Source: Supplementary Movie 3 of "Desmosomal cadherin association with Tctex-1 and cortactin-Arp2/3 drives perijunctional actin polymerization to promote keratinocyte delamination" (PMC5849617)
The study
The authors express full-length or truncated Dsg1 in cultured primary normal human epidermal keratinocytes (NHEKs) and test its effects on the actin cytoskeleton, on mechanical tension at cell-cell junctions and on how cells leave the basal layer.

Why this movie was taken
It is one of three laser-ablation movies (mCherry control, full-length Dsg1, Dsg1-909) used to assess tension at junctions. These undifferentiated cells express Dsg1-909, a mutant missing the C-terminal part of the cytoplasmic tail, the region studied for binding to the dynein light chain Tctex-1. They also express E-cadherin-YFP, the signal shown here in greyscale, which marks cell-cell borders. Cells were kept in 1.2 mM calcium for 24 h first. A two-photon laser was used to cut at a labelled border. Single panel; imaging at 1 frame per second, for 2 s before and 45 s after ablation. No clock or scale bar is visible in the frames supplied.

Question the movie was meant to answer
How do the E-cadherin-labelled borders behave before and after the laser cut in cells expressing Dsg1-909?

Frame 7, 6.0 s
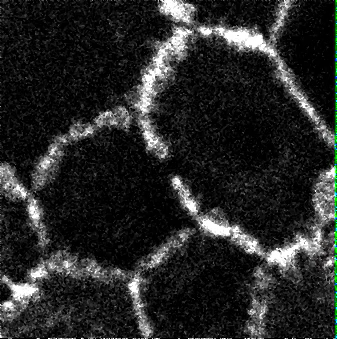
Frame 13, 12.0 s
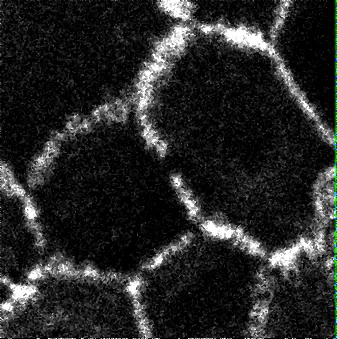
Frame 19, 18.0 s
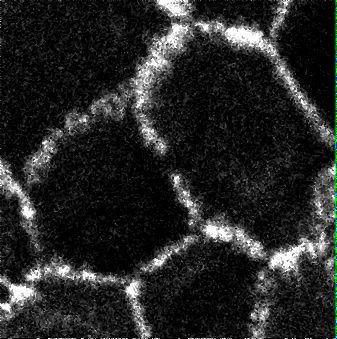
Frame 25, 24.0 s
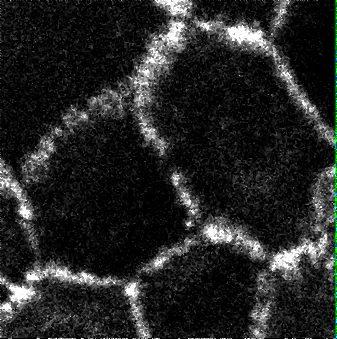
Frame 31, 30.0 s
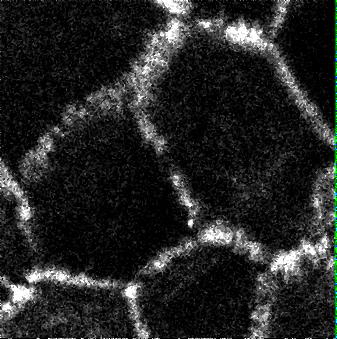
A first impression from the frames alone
Opposite sides of the expanding cell change in opposite ways: lower borders sharpen and brighten while the upper border blurs and dims. Seen: at 0 s the left cell's borders with the lower-left and lower cells are dim, broad or grainy. By about 17-24 s both are thin, continuous and brighter, and they stay so, although imaging bleaching should dim them. Over the same period the upper border spreads into a wide, dim band. The notes describe how far these borders move but not this polarity. Inference: the expanding cell may tilt its side walls, so that the lower walls become upright and the upper wall slopes through the section (overriding or underlapping the upper neighbour). Alternatively, load may compact E-cadherin on the pushed side. Tens of seconds is fast for new cadherin recruitment, so geometry is the leading explanation. If so, in-plane area overstates or misstates the volume change.

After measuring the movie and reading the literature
Opposite borders of one cell change oppositely
In one skin cell next to a laser cut, the lower-left border narrowed and brightened while the upper border widened and faded; a change in the slope of the side walls is the likeliest, but untested, cause.

When one border between two keratinocytes is cut, the left cell's outline grows by about 45% in this optical section within 45 s. The first reader saw its lower borders sharpen while its upper border blurred. The same measurement on every usable border supports only part of that.

One border of 11 in this movie, the lower-left, narrows and brightens and stays so: late width 0.75 and peak 1.32 of the start, without bleaching correction. The lower border does so briefly, then returns to its starting peak and width. The upper border clearly loses brightness, to about half; it widens mid-movie by one width measure, but not significantly late. Widening is also common elsewhere in the field: at least four other borders widen, one almost without moving. So the exception is the narrowing, and the opposite-sided pattern rests on one cell. It is absent from both other ablation movies (0 of 14 borders narrow and brighten reliably), though borders widen in the mCherry control too. Nothing ties it to Dsg1-909.

What is seen favours geometry over recruitment. In the lower-left border the inner edge travels about 24 px and the outer about 17, so the band collapses; in the upper border the outer edge leads. The lower-left integrated signal ends at 0.97 of its start while its peak stays raised. A mid-movie rise of 10-20% is near the error and depends on display scaling.

A rigid focus shift does not explain it. Sliding through fixed sloped walls would move the wider band faster, yet late in the movie the narrow lower-left border moves 5.2 px and the wide upper one 0.2 px. Haze in neighbouring cells is nearly steady. Local defocus around the wound is not excluded and may add to the broadening.

The cause is untested. The best inference is that one depth of the cell spreads more than another, so its walls change slope according to how they leaned at the start. Against it: the upper border loses about 30% beyond bleaching and stretch, the lower border's edges travel equally, and the left border keeps its width. Compaction of an overlapping contact would look the same. Fast z-stacks are needed.

The paper measures only vertex separation; its Fig. 6 mCherry strip shows a border broadening without comment, and the supplementary figures opened hold no ablation data. The nearest known result opened is in endothelium, where broad cadherin plaques at cell overlaps condense into lines. What remains is a modest caution: in single-plane ablation movies, border brightness and section area need not report adhesion or volume.

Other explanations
1. Focus change (about 20%). For: most other borders in movie 3 broaden, including one that hardly moves, so some defocus is plausible; uneven z movement caused by the wound is not excluded. Against a rigid z shift at any speed: sliding through fixed walls needs border displacement to follow width, yet in the last third the lower-left moves 5.2 px and the upper 0.2 px although the upper band is twice as wide (21.4 against 11.2 px). Width against speed: rho -0.92 in the upper border, 0.08 in the lower-left. Haze in the neighbouring cells is nearly constant.

2. Lateral compaction or spreading of an overlapping contact (about 15%). Conserved signal in a narrower band fits equally well; not separable from tilt in one section.

3. E-cadherin recruitment or clustering (about 7%). For: integral up about 10-20% mid-movie, more under gamma 2. Against: within about two errors, depends on display, gone by the end.

4. Stretch dilution and bleaching: real contributors to upper dimming, but do not give the lower-left narrowing.

5. Noise, saturation or display scaling (about 3%): the lower-left change exceeds its bootstrap interval and survives both gammas.

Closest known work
NEAREST OPENED: PMC7815704. In endothelium VE-cadherin forms planar plaques where neighbouring cells overlap and linear arrays elsewhere, and plaques cluster as protrusions retract. Same: broad cadherin bands at overlaps, able to condense into a line. Differs: endothelium, actin-driven protrusions, no laser cut, no opposite sides of one cell. What is left as new: narrowing of one border within about 25 s after a neighbouring cut while another border of the same cell fades and broadens, in 1 of 3 movies.
PMC13137838 (opened): VE-cadherin linearises about 20 min after shear-stress onset. Differs: minutes, whole monolayer, endothelium.
PMC6258672 (opened): load changes E-cadherin density in Drosophila. Differs: density, not border width or slope.
PMC6424563 (abstract only): ablation recoil depends on medial-apical tension in Xenopus. PMC10092640 and PMC11008847 (abstracts only): 3D architecture of cultured epithelia, often missed from top-down views. PMC11335210 (opened): no ablation or recoil text.
Eight searches of titles and abstracts found no match; this is weak evidence of absence.

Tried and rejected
Same width and brightness test on 25 borders in three movies: sustained narrowing with brightening in 1. The mCherry upper-left border gives a false late 'narrowing' (0.61) because the tracker follows one of two separating lines; it also dims. Rigid drift tested by haze, by width against speed and by displacement ratio: not supported as main cause, but local defocus remains open. Recruitment tested by integral: no sustained gain. Gamma tests: signs survive, amounts do not. Saturated reference borders are poor bleaching standards; the two short vertical borders give a similar correction. Watershed areas of the large and top-right cells leaked and were not used.

